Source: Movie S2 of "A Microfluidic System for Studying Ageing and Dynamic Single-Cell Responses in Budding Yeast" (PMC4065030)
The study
The authors build ALCATRAS, a PDMS microfluidic device in which budding yeast (Saccharomyces cerevisiae, S288C background) sit in arrays of small traps under constant medium flow, and test whether single mother cells can be followed for many divisions.

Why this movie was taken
It is one of two close-up movies of device operation, each showing a different budding direction relative to the flow. One trap is shown in a single greyscale transmitted-light panel (the paper's imaging is DIC), with no fluorescence visible. A trap is two vertical PDMS pillars, left and right, with a gap that is wide upstream and narrows downstream (about 3 µm gap, 4.5 to 5 µm trap length). Medium flows from top to bottom. The strain, device version, frame interval and scale bar are not given for this movie; experiments were run at 30 °C, and another movie in the paper used 10 min intervals.

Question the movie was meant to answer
Where does the trapped cell bud, and what happens to the mother and to its daughters over time?

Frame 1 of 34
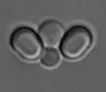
A single budding yeast mother is wedged between two PDMS pillars, with medium continuously feeding her and pressing her into the narrowing gap. She divides asymmetrically: polarity proteins led by Cdc42 choose a site, actin cables carry secretory vesicles there, and nearly all surface growth goes into the bud while her own rigid wall changes little. After mitosis, a septum forms at the neck and chitinase and glucanases cut the daughter free. Haploid cells usually bud next to the previous site, so an early choice of direction can persist over several generations. The movie asks whether the flow then removes each daughter while the mother stays to bud again.

At the start, the cell upstream fills the wide mouth of the trap and tapers against the pillars, its wall yielding to their shape. A smaller rounded cell sits directly downstream, just past the narrowest point, and is most simply read as her large bud or recent daughter, produced through the gap. The sharp boundary between them fits a bud neck or a completed septum, but transmitted light cannot show whether the cytoplasms are still joined. If that reading is right, her growth is currently directed downstream, where a released daughter would be carried away by the flow.

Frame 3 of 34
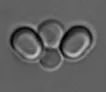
The mother is still putting her growth into the downstream cell, which supports reading it as an attached bud. It has widened, and its free end now reaches a little further along the flow, while the mother has kept nearly the same outline and the boundary in the gap has hardly moved. The bud is therefore enlarging rather than being pushed out whole.

Its rounded expansion fits isotropic bud growth. In budding yeast generally, mitotic Clb–Cdk1 activity spreads secretion from the bud tip over the whole bud surface, where glucan synthases and mannoprotein delivery extend the wall as turgor stretches it. A septin collar at the neck helps keep this new membrane and wall on the bud side. Those steps are inferred here, because nothing in this movie labels them.

A daughter that has finished cytokinesis but still sticks to the mother would also grow in G1, so cytoplasmic continuity remains unproven. Neither cell has been released, and the flow has not displaced the pair.

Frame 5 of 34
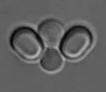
The downstream cell is still growing, and most of the gain is now along the flow. Its free end has advanced in small, steady steps while its base stays in the gap, so it has become pear-shaped, with flanks lying along the pillars and a rounded cap beyond them. Its width has barely changed, which qualifies my earlier emphasis on even, isotropic growth. Secretion may still be spread over the bud, with the pillars limiting how far turgor can stretch the wall sideways; transmitted light cannot separate this from renewed tip growth.

The mother remains wedged in place with nearly the same outline, as expected if her biosynthesis mainly feeds the bud. Her interior has lost the clear internal outline seen before, possibly because her vacuole moved or changed shape. The boundary in the gap is also less continuous at its centre. That would suit an open neck, but a slight focus change could produce both effects, so I would not infer nuclear entry or cytokinesis.

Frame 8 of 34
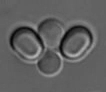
The daughter now appears to be coming loose from her mother, so cytokinesis is probably complete. At first she slid out of the gap more than she grew: about two thirds of her cap's advance was matched by her base, she widened only slightly, and the mother's tip bulged after her as a smooth, rounded edge behind a continuous boundary. Then the daughter tilted abruptly toward one pillar, opening a wedge beside the other. These whole-cell movements differ from the earlier slow growth, and suggest that the junction has become a flexible hinge. In budding yeast, Cts1 chitinase and glucanases digest the septum after it is complete (PMC4951512), and turgor or flow could then shift a partly freed cell.

A small, faint body may occupy the wedge at the mother's tip. It could be a new bud pushing the daughter aside, as expected if a haploid mother buds next to her last site, but it could equally be out-of-focus wall. The gap in the boundary that I took as possible support for an open neck closed again immediately, so it is weak evidence. The mother stays trapped.

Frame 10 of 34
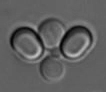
The mother has probably begun her next cycle by budding again at her downstream tip, and the new bud is pushing the previous daughter out of the gap. The faint body in the wedge first became larger and clearer beside the daughter's base. The daughter then moved downstream by roughly a fifth of her diameter, leaving that body between the two cells. Her tapered base rounded up once clear of the pillars, as a turgid wall would when no longer squeezed. Her shading also changed from that of an attached bud to one like the mother's, while the mother and pillars kept theirs. She has therefore probably shifted in depth, as a cell freed from a stiff neck could.

This strengthens the new-bud reading over out-of-focus wall. Renewed budding beside the last site fits the axial pattern of haploids, in which Bud3, Bud4, Axl1 and Axl2 mark the old division site and act through Rsr1 and Cdc42 (PMC7328677). The daughter could instead be budding back toward her mother, but daughters usually have a longer G1. She has not washed away, perhaps held by remnant septum or sheltered behind the plugged trap.

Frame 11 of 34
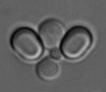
The mother is enlarging her new bud through the gap, and the bud is now displacing the previous daughter sideways. The bud has a distinct outline, and its tip reaches further downstream along one pillar. The daughter has shifted by roughly a sixth of her diameter toward the opposite pillar, with little net movement along the flow. The bud did not follow her but kept its base at the mother's tip, which favours the mother as its parent and weakens the idea that the daughter is budding back.

The bud's elongated shape suits early apical growth, when G1 Cln–Cdk1 activity generally keeps Cdc42, formins and exocytosis focused at the tip, although confinement in the gap could also shape it. Turgor-driven wall expansion probably supplies the push. The daughter moves aside rather than washing away, so a remnant of septum, wall adhesion or contact with the pillar probably still holds her. The mother's own position and outline are almost unchanged.

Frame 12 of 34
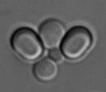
The mother is still feeding growth into her new bud, which is now widening as well as lengthening. Its flank has spread across the gap toward the far pillar by roughly a quarter of the bud's width, while its tip has advanced only slightly. This weakens my use of its elongated shape as a sign of apical growth: the bud may be growing more evenly, or the pillar and daughter may be steering turgor-driven expansion into the free space.

As the bud fills that space, the daughter moves another seventh or so of her diameter sideways and slightly downstream, with no clear change in size. Her displacement in the direction of bud expansion supports pushing by the bud, though flow could help once she pivots. She still touches the bud, so adhesion or septum remnants probably retain her. The mother stays wedged with almost the same outline, consistent with polarized secretion sending new wall mainly to the bud.

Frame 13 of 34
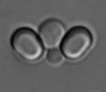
The mother has lost her first daughter to the flow and kept her new bud. Between these two frames the daughter goes from touching the bud to being absent downstream, far faster than her earlier gradual displacement. Whatever held her, whether septum remnants, wall adhesion or pillar contact, has given way. Bud expansion probably pried her into the stream and drag then carried her off, though the departure itself falls between frames. Her leaving whole shows that cytokinesis was complete, and the bud's staying at the mother's tip makes budding back from the daughter very unlikely.

Freed of that neighbour, the bud has become rounder and more centred, its flank spreading into the vacated side and its cap reaching slightly further downstream. So much of its earlier slanted shape came from crowding. The rapid rounding probably combines turgor-driven relaxation or pivoting at the neck with continued wall growth. The mother remains wedged and essentially unchanged.

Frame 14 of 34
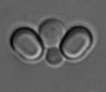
The mother keeps building her second bud, and without the first daughter beside it, it now grows mainly along the flow. Its cap has advanced by a little under a tenth of the bud's length, while its width is nearly unchanged. This small step after the quick rounding suggests that elastic relaxation or pivoting is largely over, leaving slower wall growth, probably secretion-fed and turgor-driven. The pillars still flank its base, so its shape alone cannot show whether growth is apical or isotropic.

The bud now faces the stream without a neighbour and stays at the mother's tip, as expected for a bud held by an intact neck, although the narrow gap may help. The mother remains wedged. Faint texture has appeared inside her, which could reflect moving organelles, but a slight focus change would also explain it, so it says nothing firm about her vacuole or nucleus.

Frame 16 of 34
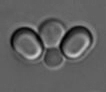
The mother's second bud is now expanding in girth as well as length, so the mainly lengthwise growth I noted last time was only a brief phase. Over two similar steps the bud widens by roughly an eighth and its cap advances by about a tenth of its length, while its base stays put in the gap. Most of the new width bulges toward the pillar on its freer side, and the opposite flank stays pressed against the other pillar. A modest focus change alters the edges, but the pillars keep their size, so this is real growth.

Broad expansion fits secretion spread over the bud surface, as follows Clb–Cdk1 activation in other yeast work, with turgor stretching the new wall wherever the pillars allow. That remains an inference. The bud has not pivoted or slipped downstream, consistent with an intact neck. The mother remains wedged and about the same size. The texture inside her has persisted and become somewhat stronger, so moving organelles remain as plausible as focus.

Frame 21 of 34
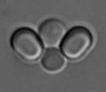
The mother is in a sustained phase of bud filling: her second bud gains roughly a fifth in both length and width, in small, even steps with no visible pause. By rough geometry that is over half again the volume. Its base stays narrow in the gap while its free part spreads beyond both pillars, still more on the freer side, and becomes nearly as wide as the mother. Balanced growth where the wall is unconfined strengthens the case for secretion over the whole bud surface. In other yeast work much bud growth occurs during mitosis, so she may be at that stage, but her nucleus and spindle cannot be seen.

The mother's outline barely changes, as expected if septins and polarized transport keep new wall in the bud. Unlike the first daughter before release, this bud has not tilted or opened a wedge, so separation has no visible sign yet. Now wider than the gap, the bud probably also helps lock her in place.

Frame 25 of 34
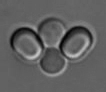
The mother is still filling her second bud, which gains roughly a tenth in both length and width. The fractional gain per frame is smaller than before, but rough geometry puts the added volume at about a third, so the bud may still be adding volume at a similar absolute rate. Delivery of wall and membrane has not clearly slowed, as it might near mitotic exit, when secretion is redirected to the neck in other yeast work.

The bud's base stays moulded to the gap while its free part swells evenly into a keyhole shape, as expected when turgor stretches new wall least where the pillars confine it. The bud has neither tilted nor opened a wedge, so separation remains unseen. The mother's upstream end advances by only a few percent, which could be slight growth or focus. Mottling inside her comes and goes, perhaps from organelle movement, but it does not reveal her cell-cycle stage.

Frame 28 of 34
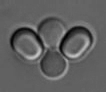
The mother has probably finished dividing from her second daughter and is starting a third bud at the same downstream site. The daughter's base and cap both move downstream by about an eighth of her length, and she widens only slightly, so most of this is whole-cell displacement, not filling. Her keyhole-shaped base becomes a smooth taper as she slides out of the gap.

The mother's tip first follows her into the gap, probably bulging under turgor as the septum is digested. A small, distinct body then appears at that tip, between the two cells. It is best read as an emerging bud, as in the previous cycle, roughly 18 to 20 frames ago, although septum remnants or a scar seen edge-on could look similar. A third bud here would strengthen the axial-budding reading, though the trap may also favour this direction.

The daughter has not tilted, so separation need not begin with the hinge-like swing seen before. She still plugs the exit, and the mother stays wedged.

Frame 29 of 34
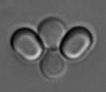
The second daughter has probably become movable at her junction with the mother, supporting the view that division is complete. Her rim has lost its sharp, even contrast and looks shallower and doubled, while the pillars and mother keep theirs. A whole-field focus change would alter all of them, so she has more likely tilted or shifted in depth. Her cap makes no clear advance downstream, so this is neither release nor measurable growth. Partial septum digestion, with flow or a growing bud pressing on her base, could allow such a movement.

The body at the mother's tip is now broader and more distinct, spanning much of the gap above a continuous boundary at the daughter's base. That fits a third bud expanding sideways against the plug, probably by polarized secretion and turgor. Yet the daughter's change in depth could also expose the mother's tip or a fluid-filled cleft, so the bud remains probable rather than proven. The mother stays wedged and unchanged.

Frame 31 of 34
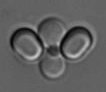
The mother is enlarging her third bud through the gap, which makes the bud reading of the body at her tip much firmer. In two steps it goes from a thin band to a compact body spanning most of the gap and roughly two and a half times as long, with a rounded front facing the daughter. A fluid-filled cleft or septum remnant should not swell this way. Focused secretion and turgor probably drive it, as in the previous cycle, and three successive buds now leave by the same end.

The second daughter's base retreats as the bud advances, but her cap barely moves downstream, so she looks shorter. Her base may be rounding or denting under pressure, or the bud may overlap her in depth. Her rim is sharp again, but she does not regain her attached look: her shading now matches the mother's, as the first daughter's did when she was displaced. The change therefore lasts, which supports a real shift in depth and a junction that has loosened. She still rests against the bud, and the mother stays wedged.

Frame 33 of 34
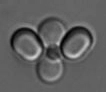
The mother's third bud is now pushing the second daughter out of the trap, repeating how the first was displaced. The bud lengthens by roughly a third and broadens more modestly, its front angling toward one pillar. The daughter moves about an eighth of her diameter downstream and a similar distance toward the opposite side, while her width stays the same. She therefore moves as a whole cell, which adds to the evidence that cytokinesis is complete and her junction is giving way.

The bud keeps its base at the mother's tip, so the mother is clearly its likeliest parent. Polarized secretion and turgor probably drive the push, with flow adding drag as the daughter leaves the gap. The daughter's base still appears cupped around the bud's front, from denting or overlap in depth. She remains in contact, perhaps through wall adhesion or septum remnants, and has not washed away. The mother stays wedged, nearly unchanged, still sending new growth downstream.

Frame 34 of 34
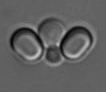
The mother has now lost her second daughter to the flow and kept her third bud, completing the same release sequence as before, 21 frames after the first loss. The daughter goes from resting on the bud to absent within one frame, so her last contact failed abruptly; bud growth probably levered her into the stream and drag took her. Her leaving whole confirms that cytokinesis was finished, while the bud's staying at the mother's tip makes the mother its parent.

Without that neighbour, the bud's slanted front becomes a smooth, centred cap about a fifth of its length further downstream, probably through elastic relaxation plus continued turgor-driven growth. The bud stays dark once alone, so its contrast was not evidence of overlap with the daughter.

The mother remains wedged with nearly the same outline. She has directed three successive buds downstream, consistent with axial budding reinforced by the trap, though three cannot separate the two.

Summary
A trapped yeast mother works as a repeating producer of daughters. Polarized secretion and turgor put most new wall into a bud, cytokinesis separates it, and flow takes the daughter while the narrowing gap holds the mother. The frame interval is not given, so times are in frames. From frames 1 to 8 her first daughter enlarged downstream, slid partly out of the gap, then tilted. By frames 8–10 a second bud had probably appeared at the same end. It pushed the first daughter aside, and she was gone by frame 13. The second bud then filled through about frame 25 until it was about as wide as its mother. A third bud probably emerged at frame 28, was clear by 31, and displaced the second daughter, who was gone by frame 34. Successive buds thus appeared 18–20 frames apart and losses came 21 frames apart. Each daughter's shading changed lastingly around the time of the next bud (frames 8–10 and 28–30), probably as she came loose and shifted in depth. The mother stayed wedged; her visible length rose by about a tenth. Polarity proteins, septins and septum-digesting enzymes are known from other work and were not visible here.

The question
The movie answers this clearly for this cell over a short time. She buds downstream, through the narrow gap. Frame 1 shows the first daughter already there, frames 10–14 the second bud, and frames 28–34 the third. The mother remains in the trap throughout. Each daughter grows downstream, is displaced by the next bud (frames 10–12 and 28–33), and disappears within one frame (by 13 and 34), presumably carried off by flow. The first daughter's parentage is inferred, because her emergence precedes the movie. Long-term retention and ageing remain unanswered. So does the cause of the budding direction, but the paper's companion Movie S3 helps: a mother in a similar trap keeps her upstream direction, placing a new bud beside the previous daughter. Persistence in either direction fits axial budding, so the trap need not set the direction, though it may bias it. In another trap design about 70% of cells budded downstream (PMC11657196).

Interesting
1. Each daughter left only after the next bud had grown roughly 3–6 frames, and the remaining bud was similar in length both times (frames 13 and 34). In Movie S3 the upstream daughter also left about 4 frames after the next bud appeared. Bud growth may set the moment of release. Confidence is moderate, from three events. Delaying budding with a Cln-repressible strain, or varying flow, would test whether daughters then stay longer.

2. Attached buds looked darker than the mother even at full size, then took on her shading within one or two frames (8–10 and 28–30), without comparable growth. Movie S3 shows the same switch twice, the first time two or three frames before a new bud was clear. This speed favours a change in depth at separation over vacuole content or cytoplasmic density. The switch may therefore mark separation without a label. Confidence is moderate. Focal stacks with a septum or septin marker, and cells lacking Cts1, would test it.

3. The mother's upstream end advanced by about a tenth of her length between frames 1 and 33, mostly in frames 1–6 and 23–26, while her tip in the gap stayed near its starting place. It fell back slightly when the second daughter left. Mothers are known to enlarge with successive divisions, so this may be growth, though focus or seating could contribute. Confidence is low to moderate. Volume measurement with a cytoplasmic fluorophore and wall pulse-labelling over many generations would test it.

